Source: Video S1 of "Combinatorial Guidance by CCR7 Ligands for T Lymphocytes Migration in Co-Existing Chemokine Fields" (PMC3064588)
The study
The authors place activated human peripheral blood T cells in a fibronectin-coated microfluidic channel and film how they move in single or superimposed fields of two chemokines, CCL19 and CCL21, which share the receptor CCR7. They compare the tracks with a mathematical model.

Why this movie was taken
It is the single-chemokine condition with a 100 nM CCL21 gradient, a dose chosen as physiological; other movies show uniform CCL21, CCL19 gradients and combined fields. One panel, grey-scale microscope images; the cells carry no described fluorescent marker. The green wedge at the right is a drawn label for the CCL21 gradient: its wide, dark end (bottom) is taken to be the high-concentration side. The blue arrow marks the direction of medium flow, right to left, across the gradient. Blue scale bar 100 µm. Images were taken at 6 per min (10 s apart); the printed clock runs from 0 to 30 min.

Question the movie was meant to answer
How do T cells move in a 100 nM CCL21 gradient, and do their paths have any preferred direction relative to the gradient?

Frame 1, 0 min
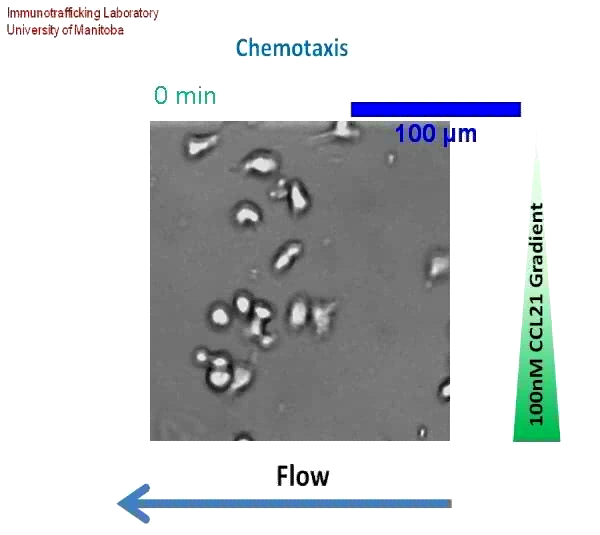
Activated T cells sit on fibronectin, which their integrins can grip, while medium carrying CCL21 flows past and holds a gradient across the stream. From other work, CCL21 binds CCR7, a Gi-coupled receptor. A T cell compares CCR7 occupancy along its length, builds actin through Rac at the better-stimulated side, and contracts myosin at the rear to pull up its tail, or uropod. This steering helps guide CCR7-bearing T cells into and within lymph nodes. At high dose, receptors can saturate or desensitise, weakening the directional cue. The experiment asks whether 100 nM CCL21 attracts cells, merely stirs them, or sends them down the gradient. Because flow runs across the gradient, drift with the stream can be told apart from a response to chemokine.

The population starts out mixed. Several cells toward the low-CCL21 side are already elongated or tapered, one with a thin tail, so they are probably polarised and adherent. Others nearer the source are round and compact, some in clumps, and probably less polarised or less firmly attached; one neighbour is spread and ragged-edged. The long axes point in different directions, so no shared alignment with gradient or flow is evident. Shape alone cannot show which cells are migrating, or where.

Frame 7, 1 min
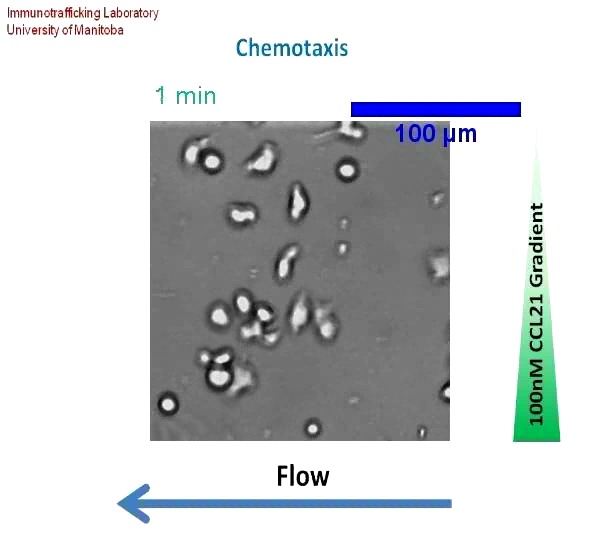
Attached T cells are remodelling within this first minute, and a few are shifting toward the CCL21 source. The ragged cell gathers its mass into a rounded, bright end on the high-CCL21 side, leaving a fainter part behind, so it is probably polarising. Its neighbour tapers at both ends. The slender cell above them bends and advances about 5 µm up the gradient, and the tapered cell at the low-CCL21 edge moves a similar distance toward the source and slightly downstream. Probably actin pushes the front while myosin draws in the rear. However, the arched cell nearby mainly remodels into a two-lobed shape, and one minute cannot separate CCR7 steering from random wandering.

Other round cells appear and vanish between exposures, some passing beside attached cells; these are probably suspended cells carried by the stream. The compact, clumped cells stay put, so they are held against the flow better than their roundness suggested.

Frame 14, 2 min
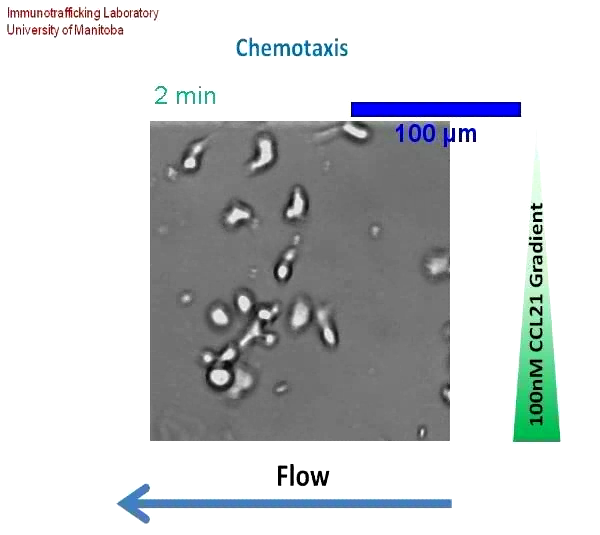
Several attached T cells are now building a clear front-rear axis, though polarity is running ahead of travel. The formerly ragged cell gives the strongest case: its compact bright end moves about 5 µm toward the CCL21 source while the faint rear stays behind as a tail. This supports the earlier reading that it was polarising, probably with actin driving the front and myosin yet to release the rear. The slender cell above it, and one at the low-CCL21 edge, also concentrate their mass on the source side with a thinner extension behind, but neither clearly advances.

Other cells do not follow suit. The ragged cell's tapered neighbour rounds up in place, the two-lobed cell becomes triangular, and an elongated cell at the low-CCL21 side stretches further down the gradient. In the clump, one cell extends an arm downstream and toward the source until it meets a neighbour, so contact may be steering it as much as CCR7. Attached cells show no common drift with flow.

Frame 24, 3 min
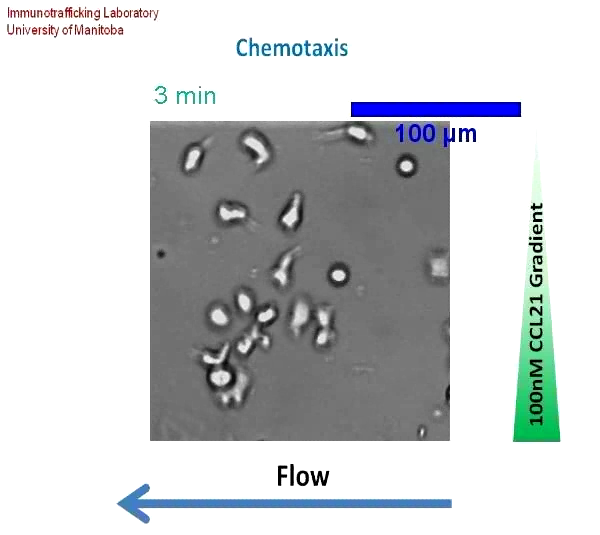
T cells are renewing their fronts faster than they are travelling, and only some of this remodelling favours the CCL21 source. The clearest up-gradient shift comes from the cell above the slender one, whose bulk moves about 5 µm toward the source and leaves a tapered rear. The slender cell draws out a longer tail while its compact front spreads, but barely advances, so its adhesive rear is probably still holding.

The formerly ragged cell weakens as evidence for steady attraction: its front splits into two lobes, then the downstream one dominates, without further progress up the gradient. Competing Rac-driven protrusions could produce this, whether or not CCR7 biases the choice. Nearer the low-CCL21 edge, the curved cell swings one end downstream.

In the clump, the bridging arm withdraws into a compact body toward the source, and the cell behind the large round one sends out source-facing prongs. Several round cells stay fixed, which argues against general flow-driven drift.

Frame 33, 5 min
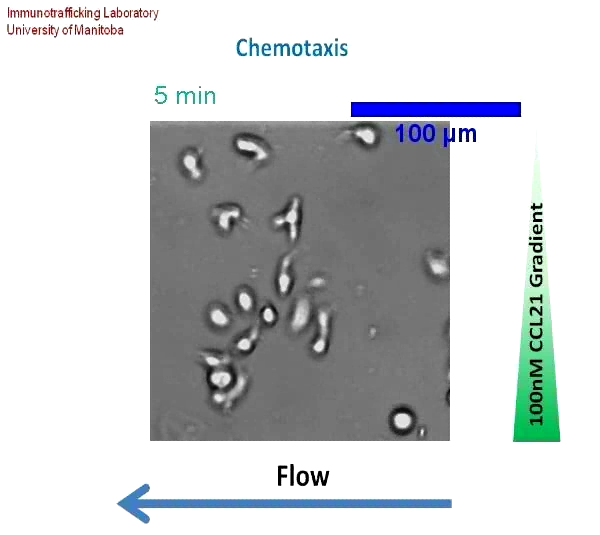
Several T cells are now turning competing protrusions into a single leading end and advancing toward the CCL21 source. The slender cell's forked front consolidates within about a minute, then its compact body moves roughly 5-7 µm up the gradient with its tail trailing. The formerly ragged cell likewise advances its bright end about 5 µm, so its earlier stall looks like a pause, though its long tail is still anchored. Probably one Rac-driven front wins and myosin pulls the body after it. A clumped cell also loses its side lobe, leaving a source-side body and a trailing tail.

The cell above the slender one still has rival fronts, one arm reaching toward the source and another downstream. The cell at the low-CCL21 edge creeps a few micrometres upstream while its tail shortens, so flow is not simply pushing it. One clump cell rounds up and others stay put. The up-gradient bias is stronger, but still confined to a few cells.

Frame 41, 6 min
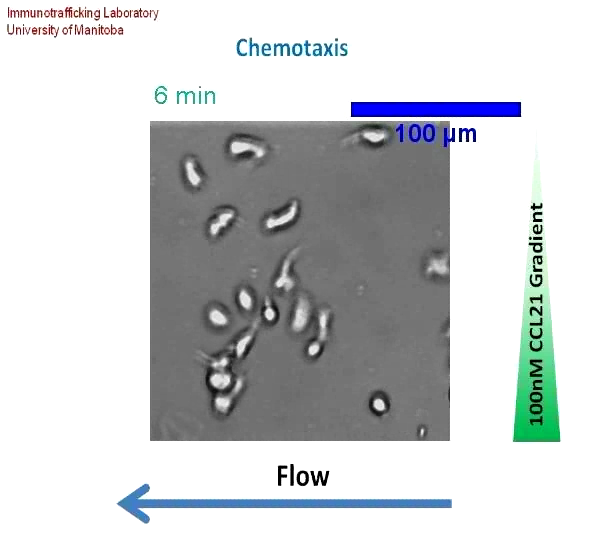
T cells are settling their polarity contests, and CCL21 does not always win. In the cell above the slender one, the source-facing arm retracts as the downstream arm becomes the leading end, carrying its bulk about 5 µm across the gradient. Probably one actin-rich front starves its rival, and here chance or flow outweighs CCR7 bias.

The slender cell pauses as its front forks again, behind a longer tail. The formerly ragged cell moves about 4 µm obliquely, downstream and toward the source, its tail still anchored. Clearer source-directed movement comes from a low-CCL21 cell, which turns from two-lobed to elongated and advances about 5 µm, and from the hindmost clump cell, which gathers into a compact front. The low-CCL21-edge cell continues upstream.

A new round cell arrives from suspension and stays most of the minute, shifting slightly upstream, so it has probably attached through integrins. Bias toward CCL21 remains mixed.

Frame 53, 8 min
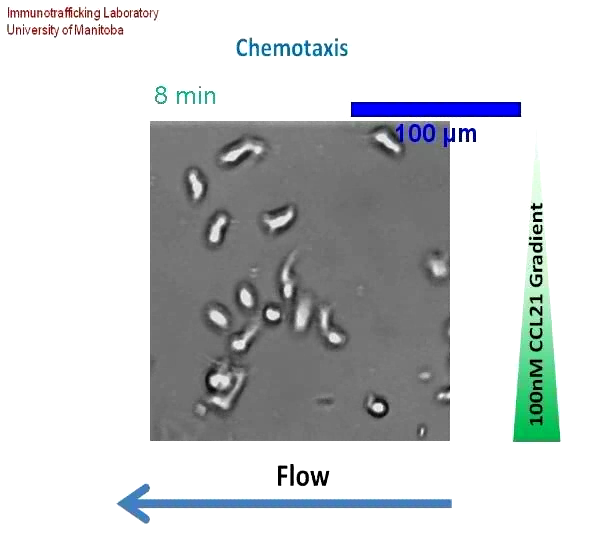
T cells near the low-CCL21 side now show the most consistent movement toward the source, while those further up the gradient keep switching fronts. The small elongated cell advances about 7 µm up the gradient. Its once two-lobed neighbour swings parallel to the gradient and gains 4-5 µm, and the curved cell pushes its downstream end toward the source. The low-CCL21-edge cell pulls in its tail, then points obliquely toward the source while still moving upstream; probably myosin contraction has freed its rear from fibronectin.

The formerly ragged cell reverses its earlier choice. Its front forks, the downstream lobe withdraws and an upstream lobe takes over, costing it several micrometres of progress up the gradient while its tail holds. The slender cell resolves its fork and advances about 4 µm, but the cell above it forks in place. Partial CCR7 saturation could weaken steering nearer the source, though adhesion and chance also fit. The newly attached round cell holds against flow.

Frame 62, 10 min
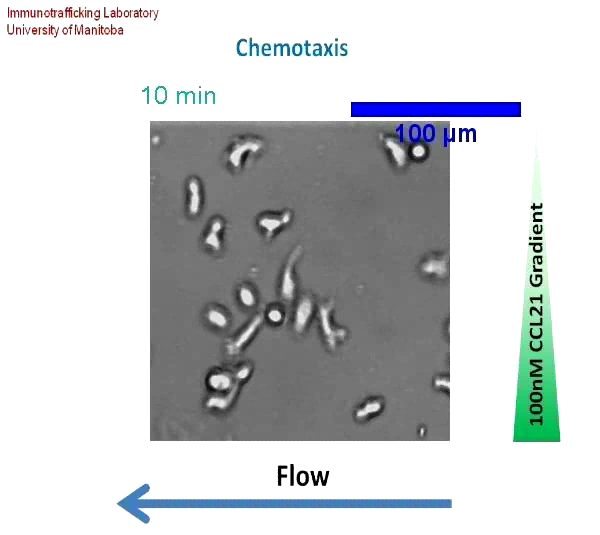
T cells at the low-CCL21 side keep advancing, and several now separate a broad front from a narrow rear. The small elongated cell gains about 8 µm toward the source. The low-CCL21-edge cell moves about 6 µm up the gradient, again drifting upstream. The once two-lobed cell gains some 4 µm as its source side widens behind a pinched, knob-like rear, and the cell above the slender one shapes itself similarly while moving obliquely downstream. These knobs are probably uropods squeezed by myosin, with Rac-driven actin spreading the front.

Further up the gradient, T cells remodel more than they travel. The slender cell's compact front melts back into a wedge without advancing. The formerly ragged cell flattens and forks again, its downstream lobe re-emerging, so its upstream choice was temporary. A solitary round cell near the source, probably the recent arrival, elongates and shifts about 5 µm downstream, so attachment is giving way to polarity without clear attraction. This contrast fits weaker steering at high CCR7 occupancy, but tail adhesion could also explain it.

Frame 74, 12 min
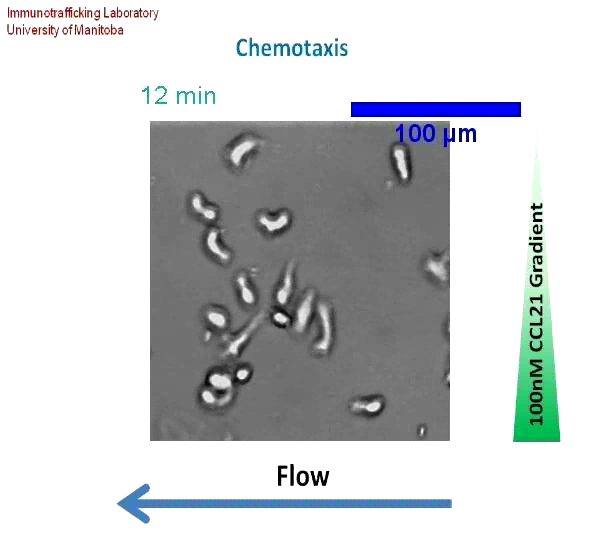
T cells at the low-CCL21 side continue toward the source, and myosin is probably now freeing the slender cell's rear. Its front gathers again into a compact end and gains about 4 µm, while its tail tip draws in by roughly 9 µm, so the anchored tail was a delay rather than a permanent block.

The low-CCL21-edge cell aligns with the gradient and advances about 7 µm. The small elongated cell and its once two-lobed neighbour each gain about 6 µm up the gradient, the former also veering upstream until its front nearly meets the latter's rear, where contact may now affect steering.

The formerly ragged cell loses its upstream lobe within about 20 s, then hooks its single front downstream without clear net progress. The cell above the slender one extends and withdraws a source-facing arm in place. Near the source, the solitary cell shifts its bulk to its upstream end and leaves a thin downstream tail, so polarity there still shows no clear attraction.

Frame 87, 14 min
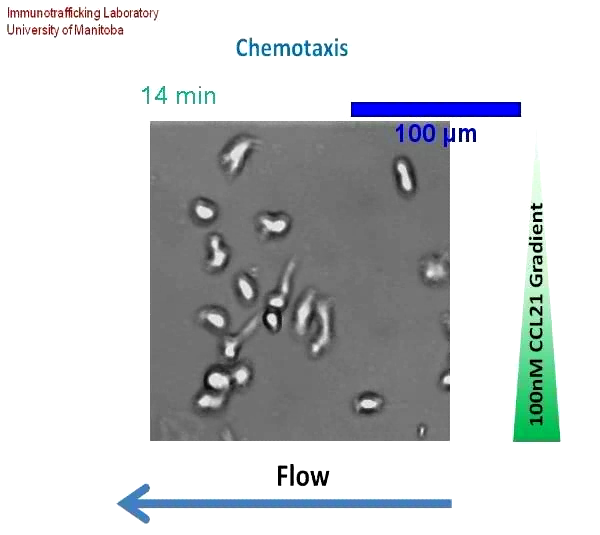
T cells in weak CCL21 still make the clearest gains, but contact and persistent adhesion now limit several of them. The low-CCL21-edge cell stays elongated and advances about 8 µm toward the source, veering slightly upstream. The once two-lobed cell gains roughly 5 µm as a bulging, lobed front replaces its smooth crescent. Behind it, the small elongated cell pulls in its rear but barely moves its front, ending compact; probably myosin keeps contracting while contact with the cell ahead hinders protrusion. The curved cell forks its front and creeps downstream with its tail anchored.

The slender cell's bright head advances a few micrometres, then bends downstream where it meets a round cell. Its tail tip holds, so rear release is stepwise rather than complete. The formerly ragged cell narrows its front into a small downstream knob without gaining on the source. The solitary cell nearest the source retracts its tail, then alternately shortens and re-extends along the flow, ending as an ellipse that has shifted by less than 2 µm. It is still active, but no end has become a lasting front. Weaker steering at high CCR7 occupancy remains possible, but crowding is a rival explanation except for that isolated cell.

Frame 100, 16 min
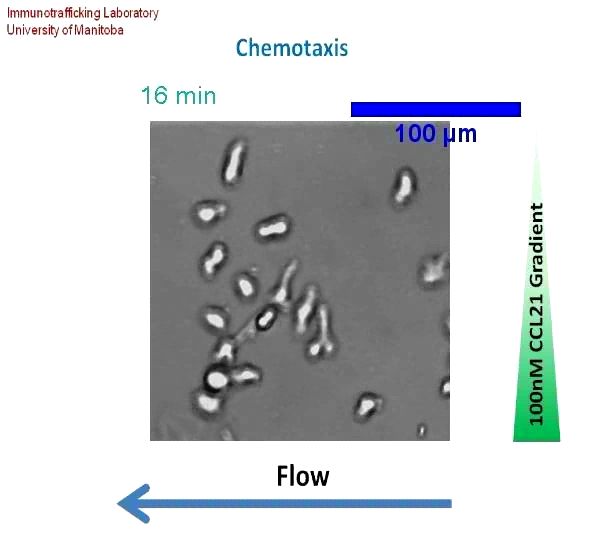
T cells at the low-CCL21 side are converting anchored or rounded shapes into up-gradient steps, while those further along keep splitting their fronts. The curved cell shows this best: its tail pulls in, its fork resolves, and it ends smooth and aligned with the gradient, its front about 5 µm nearer the source, probably because myosin freed the rear. The low-CCL21-edge cell shortens, re-extends toward the source and gains about 7 µm. The once two-lobed cell mainly draws in its rear as a downstream lobe takes over its front.

Elsewhere polarity is less settled. The cell above the slender one swings from oblique to nearly across the gradient. The formerly ragged cell regrows an upstream lobe beside its downstream knob. The solitary cell near the source stretches along the flow, gathers its mass at the downstream end and leaves a faint remnant upstream. In the last half minute it turns, pushing out a new end obliquely toward the source, so it can still point up the gradient at high CCL21. The slender cell's head backs off about 3 µm from the round cell, which itself elongates and turns along another cell's tail, so contact probably guides both.

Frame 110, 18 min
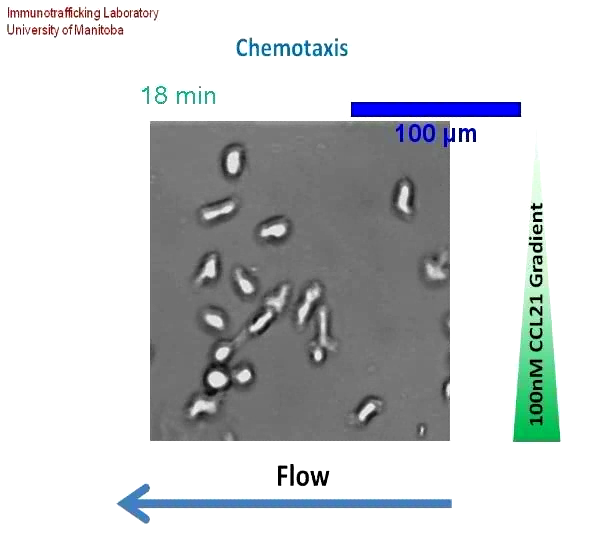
T cells are retracting long tails and contracting, but freeing the rear does not by itself move a cell up the gradient. The slender cell shows this best: its tail pulls in by about 12 µm, probably because myosin finally breaks its fibronectin grip, yet its compact head spreads into a faint wedge and barely advances. The round cell touching it lengthens along the neighbouring tail, which still fits contact guidance. The formerly ragged cell loses its upstream lobe and its downstream knob gains about 4 µm toward the source. Its once tapered neighbour, almost stationary until now, instead broadens at its low-CCL21 end and shifts about 5 µm down the gradient.

The low-CCL21 side is now less uniform. The edge cell gains about 7 µm toward the source and the once two-lobed cell about 5 µm, but the curved cell shortens from both ends, giving back its earlier front advance, and the small elongated cell stretches upstream across the gradient. Stalling is therefore not confined to high CCL21, which weakens the case for CCR7 saturation; intermittent polarity explains it as well. The solitary cell near the source elongates obliquely and creeps about 3 µm toward it.

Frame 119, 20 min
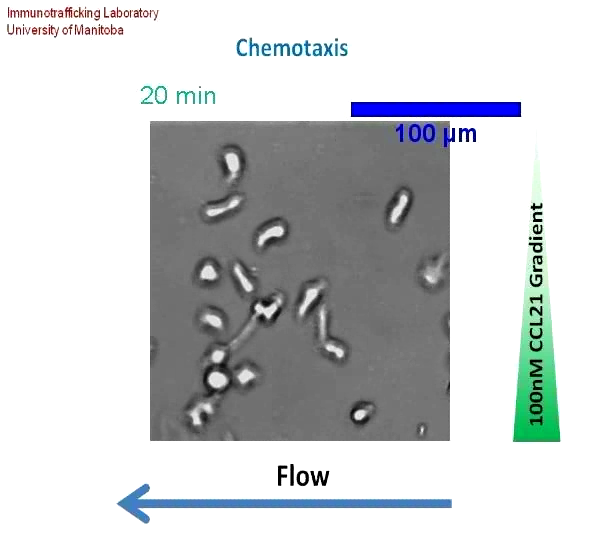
T cells in contact are changing position in ways CCL21 steering would not predict. The round cell that had stretched beside the slender one pulls back its source-facing end by about 8 µm, down the gradient and slightly against the flow. It ends as a lobed body overlapping the slender cell. It lies along its neighbour's tail while doing so, which fits contact guidance, but contraction onto the slender cell would look the same. Flow cannot have pushed it that way.

The formerly ragged cell replays its contest: a faint upstream lobe grows until its front is an even fork, then wins within the next minute as the downstream knob drains into it. The front shifts over 10 µm upstream without gaining on the source, while the long tail stays anchored. Probably a limited actin supply moves between rival Rac zones.

The low-CCL21-edge cell still gains about 6 µm toward the source, now veering downstream, while the once two-lobed cell mostly bends. The isolated cell near the source rounds up, moving about 4 µm downstream and 2 µm toward the source, so attraction remains patchy.

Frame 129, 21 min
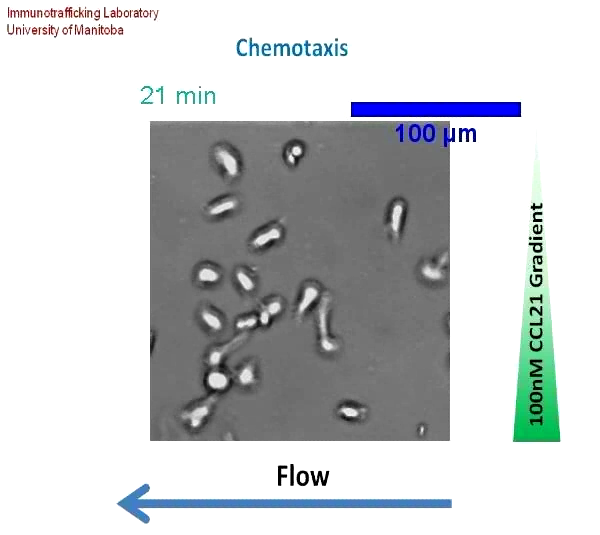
T cells that overlapped are now coming apart, while the formerly ragged cell abandons another front. The lobed body over the slender cell resolves into two compact bodies: one lengthens along the neighbour's tail, toward the source and downstream, while the other stays upstream with a bright knob between them. Because they overlapped, I cannot say which is the crawling cell, but movement along the tail still fits contact guidance.

The formerly ragged cell withdraws its upstream front by several micrometres into a compact end, its tail still anchored, so the latest win was again temporary. The low-CCL21-edge cell aligns with the gradient, gains about 5 µm toward the source and extends a faint front there. The once two-lobed cell straightens with little gain, and the small elongated cell shortens.

The solitary cell near the source rounds, then elongates along the flow and moves about 6 µm downstream without approaching CCL21; migration or weak adhesion could explain this. A new round cell settles at the low-CCL21 side and holds, probably through integrins.

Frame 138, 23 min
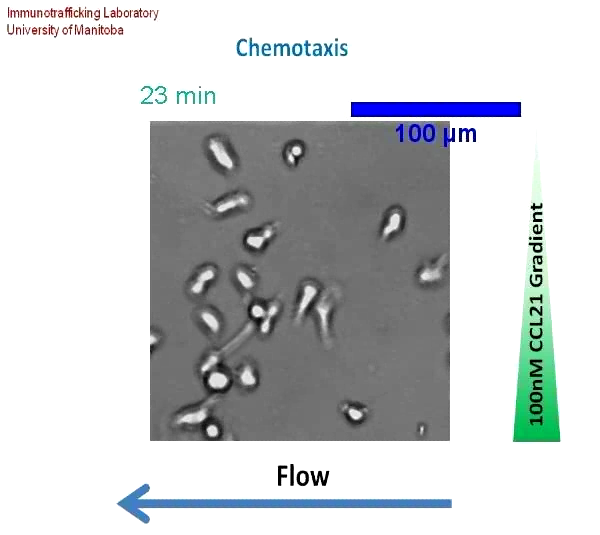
T cells can reverse their whole front-rear axis, not just choose between neighbouring fronts. The long-tailed cell upstream of the clump, apparently the formerly ragged one, spreads a faint, flat disc from its low-CCL21 end. Its compact source-facing head then drains back into the stalk, leaving a thin point. Probably Rac-driven actin has built a new front in what was the rear, as the brightest mass shifts roughly 20 µm down the gradient and the whole cell about 10 µm. Its low-CCL21 end was therefore not just a passive, anchored tail.

In the clump, the cell stretched along its neighbour's tail contracts into a rounded body and retreats about 9 µm away from the source, while the exposed tail holds. Its partner, probably the slender cell, does the opposite: it pushes a compact lobe about 6 µm toward the source and draws out into a dumbbell. Two cells in contact at the same CCL21 level thus move in opposite directions.

The low-CCL21-edge cell shortens and bends downstream, gaining only about 4 µm. Two other cells near the low-CCL21 side move oppositely along the flow axis, again arguing against common drift. CCR7 biases polarity here, if at all, without locking it.

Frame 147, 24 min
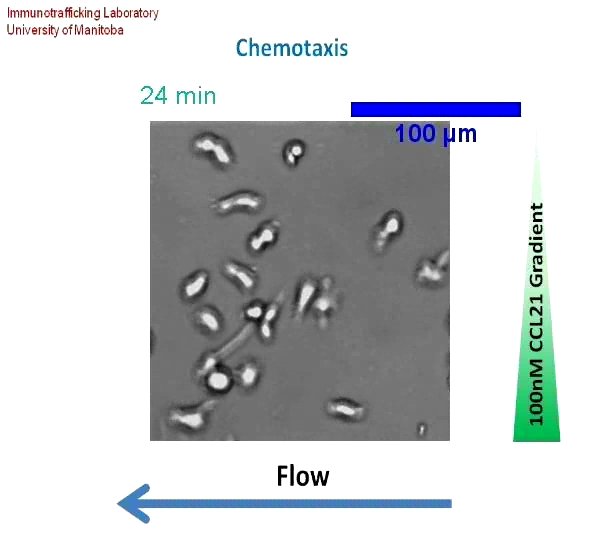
T cells can free an old rear without keeping the new front that replaced it. The reversing cell upstream of the clump first widens its thin disc into a fan away from the source. The fan then breaks into lobes and shrinks to a small knob, while the source-facing point pulls in by about 11 µm and mass gathers in the middle. Probably myosin frees the old end while Rac-driven actin fails to sustain the new one, so the reversal noted earlier is stalling.

CCL21 still does not impose a common direction. The isolated upstream cell on the low-CCL21 side extends a faint protrusion several micrometres toward the source, but two others extend downstream and away from it, and another shifts about 5 µm upstream. The solitary cell near the source elongates along the flow and moves about 5 µm downstream, again without attraction; weak adhesion remains possible. In the clump, the bridging tail still holds.

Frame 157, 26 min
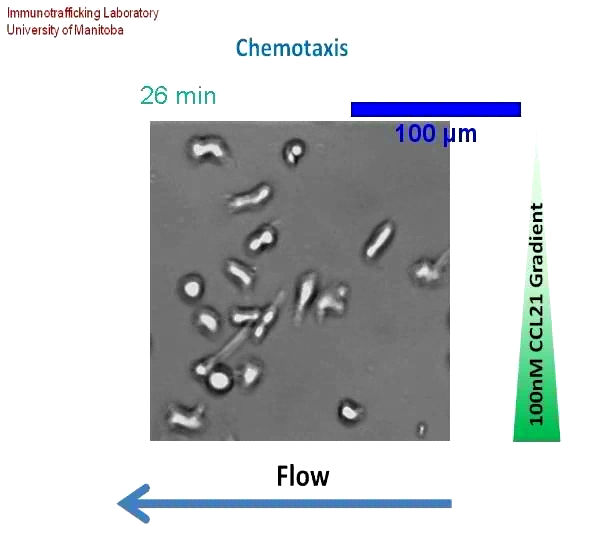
T cells are turning thin protrusions into working fronts, but CCL21 still does not set one direction. The isolated upstream cell at the low-CCL21 side makes the clearest gain: its faint protrusion thickens until the cell is a straight rod, and its bulk moves about 8 µm toward the source and nearly as far downstream. Actin there has probably stabilised and cell contents have flowed in behind it. This is the same cell that began at the low-CCL21 edge, so it has kept its course for most of the half hour. Not far away, another cell crawls about 6 µm upstream and slightly away from the source, trailing fine rear strands.

The reversing cell upstream of the clump turns sideways, its far knob fading as new lobes spread upstream, so its stalled reversal has become a third axis. In the clump, one rounded cell stretches about 8 µm downstream across the bridging tail rather than along it, so contact guidance is not binding.

The solitary cell near the source bends, then rounds up by retracting its downstream end against the flow, which weakens the earlier passive-drift explanation.

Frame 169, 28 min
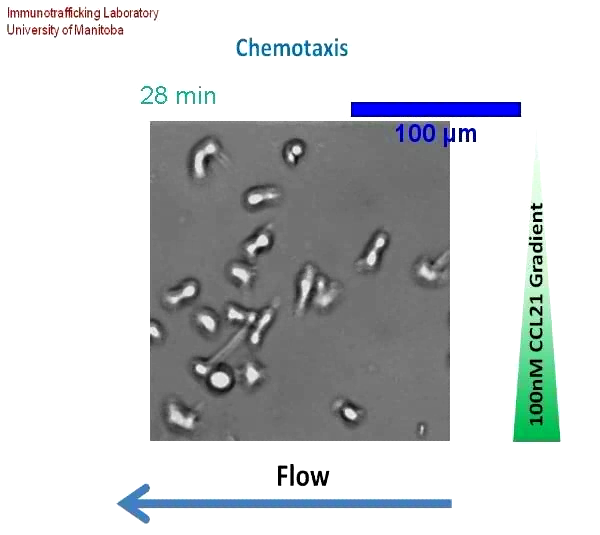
T cells near the low-CCL21 edge are steering by bending, because a new front can turn the body while the rear is still held. The downstream edge cell, the one earlier called curved, does this over about two minutes, swinging from across the gradient to pointing at the source. Its leading end gains about 12 µm, and fine strands trail behind, probably rear adhesions peeling from fibronectin. The isolated upstream rod pinches at its waist, draws in its rear and extends a faint source-side protrusion.

Other cells ignore that direction. The cell crawling upstream pulls in its rear by about 10 µm, probably through myosin, and thins into a faint leading end. Another enters from the downstream border against the flow, while a round cell beside the clump, the once two-lobed one, extends downstream and becomes two-lobed again. The reversing cell shifts about 4 µm away from the source, crowding its neighbour, which also edges down the gradient. The solitary cell's new protrusion points that way too. Attraction remains patchy, clearest where CCL21 is weak.

